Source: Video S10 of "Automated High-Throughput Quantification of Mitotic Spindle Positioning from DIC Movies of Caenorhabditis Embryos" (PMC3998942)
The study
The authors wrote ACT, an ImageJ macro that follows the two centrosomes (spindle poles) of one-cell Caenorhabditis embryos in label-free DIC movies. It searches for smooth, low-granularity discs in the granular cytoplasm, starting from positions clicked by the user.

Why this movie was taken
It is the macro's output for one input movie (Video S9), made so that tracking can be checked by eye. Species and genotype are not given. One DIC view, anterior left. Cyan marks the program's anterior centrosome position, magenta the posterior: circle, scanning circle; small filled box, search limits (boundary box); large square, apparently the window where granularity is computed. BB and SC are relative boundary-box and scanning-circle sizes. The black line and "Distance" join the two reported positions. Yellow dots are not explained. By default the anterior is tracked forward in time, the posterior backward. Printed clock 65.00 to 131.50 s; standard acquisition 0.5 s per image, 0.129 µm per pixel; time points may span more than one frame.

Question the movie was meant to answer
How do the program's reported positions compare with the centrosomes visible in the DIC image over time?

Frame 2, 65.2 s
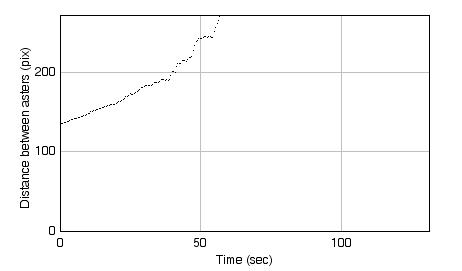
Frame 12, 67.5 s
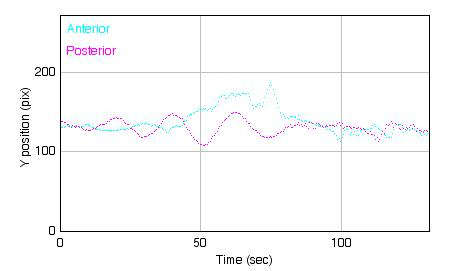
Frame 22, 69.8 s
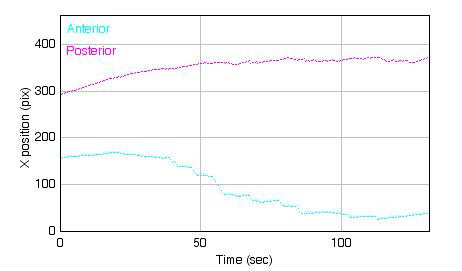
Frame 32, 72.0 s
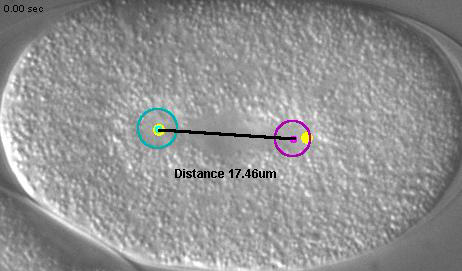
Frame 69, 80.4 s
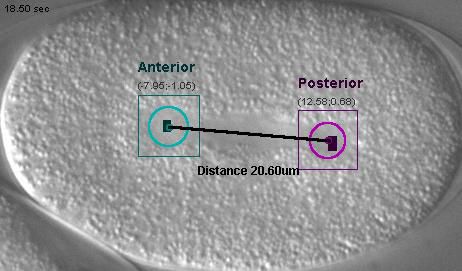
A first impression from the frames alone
The posterior pole's 'steady 0.24 µm/s' advance sits exactly at one pixel per time point, so it may be set by the tracker. Printed posterior x rises 8 pixels in 8 steps (5.5 to 9.5 s), 8 in 8 (9.5 to 13.5 s) and 9 in 9 (13.5 to 18 s). That is 0.258 µm/s with no variation. The same one-pixel march returns from 126 to 131.5 s (11 pixels in 11 steps), when no pole motion is visible. No sampled interval shows a faster posterior-directed gain, although anterior-directed shifts do exceed one pixel per step (18.00 to 17.35 µm in 4 steps from 114.5 s). At 0 s the mark lies about 1.6 µm anterior of the probable click, as a backward run overshooting anteriorly would leave it. If the click is right, the pole advanced about 2.8 µm by 18.5 s, or 0.15 µm/s, so early speed and elongation would be overestimated. Real motion close to this speed is also possible.

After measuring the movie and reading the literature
Tracker's one-pixel speed limit mimics steady pole motion
The program seems unable to report a spindle pole moving toward the rear faster than one pixel per image, so its perfectly even early advance is partly a software limit, although in this embryo the real pole moved at nearly the same average speed.

First, what is missing: I could not run ACT itself or open the raw klp-7 movie (S3), so the tracker's inner choices are inferred.

In the one-cell worm embryo the posterior spindle pole moves rearward as the spindle elongates. Is its strikingly even advance in Video S10 biology or tracker?

The observation holds. The mark gains exactly one pixel in 35 of 36 steps from 0 to 18 s and in 11 of 11 from 126 to 131.5 s. It never gains two in 263 steps, yet loses up to six. Table S2 supplies the rule: the posterior search box spans Xc-1 to Xc+hbb/2. This pole is by default tracked backward, so one pixel is the largest anterior step per frame, and forward speed cannot exceed 0.258 µm/s. The ceiling holds in 4 of 4 other outputs opened (S2, S6 per frame; S4, S8 per two frames). In S12, 479 of 483 steps obey; four +2 steps do not and may be fitting errors.

The inference that early speed is greatly overestimated is weaker. In the raw input, aligned to S10, the disc's distal edge moves 0.248 +/- 0.007 µm/s over 0-18 s, against 0.249 for the mark; granules beyond it move 0.23. Some measurements lean the reader's way: edge speed is only 0.21 in each 5 s window before 15 s, then 0.32; loose-limit runs of my tracker give 0.225-0.246 backward and as little as 0.203 forward; at 10 s the mark lies about 0.8 µm posterior of their minimum. A 10-20% overestimate is therefore possible; the proposed 0.15 µm/s is unlikely. Halving my cap gives exactly 0.129 µm/s, so a cap can dictate speed. The 0 s click is probably too distal, though the disc is ill-defined then. At 126-131.5 s texture hardly moves while the mark marches 11 pixels, most simply convergence from the final click.

The limit matters when a pole outruns it. In Fig 4D, one mcak(RNAi) embryo, the automated trace is a straight ramp while the manual trace stalls, then rises steeply. The matching S4 interval is 23 of 23 steps at the limit; my own check of that movie's pixels was inconclusive.

The source paper prints both rule and plot but, in the text I read, no speed ceiling. Figs 1, 3, S1, S3-S5 and Table S1 were not opened. A nematode survey cites the program; any effect there is untested.

Verdict: a software artefact with a documented mechanism; a useful caution, little biology.

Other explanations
1. Only real uniform motion at 0.258 µm/s: mean agrees (edge 0.248), but 0 of 263 steps exceed +1 and the same march occurs on a nearly still pole in 11 of 11 late steps (4%).
2. First reader's 0.15 µm/s true advance: depends on the 0 s click (~x 366). Raw edge and granules give 0.23-0.25; backward runs with caps of 4-14 px/s end at 348, ACT at 353. But the disc is ill-defined at 0-5 s, loose runs jump irregularly there, and the slowest forward run gives 0.203 (10%).
3. A smaller overestimate, 10-20%: not excluded (about 25%); 5 s edge windows favour it for 0-15 s, the 0-18 s edge fit does not.
4. Drift, duplication or overlay error: offset constant at (60,50) in 5 of 5 frames registered (under 1%).
5. Integer rounding alone: cannot forbid +2 while allowing -6 (about 1%).

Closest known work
Nearest, opened: PMC3998942 (source): same box rule and the Fig 4D ramp. Left as new: only the reading that these make a posterior speed ceiling, and that it flattens S10 and S4. PMC5794175 (passages opened): 42-species survey, 0.5 s images, tracked with a program citing this paper (its ref 56) or by hand, reporting spindle elongation speed; no cap mentioned in the passages read; whether its data are affected is untested. Abstract only, not opened: PMC1175842 (entropy-based DIC nucleus detection) and PMC5071606 (precise spindle tracking). Two searches on displacement limits returned nothing specific; clipping by a limited search window is general knowledge.

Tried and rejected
Could not be run: ACT itself; raw S3 (movie limit); hand tracking of the disc. Raw S9 was decoded at every second frame, so the re-implementation used 1 s steps and doubled limits. Inconclusive: the free granularity minimum in S4 scattered because of overlay masking, and the S4 distal edge agrees only roughly with Fig 4D. Rejected: the 0 s click as ground truth. Against me: 4 of 483 S12 steps exceed the ceiling; edge speed is below the mark's in 3 of 3 windows before 15 s. view_frames could not show S12; it was read from disk.

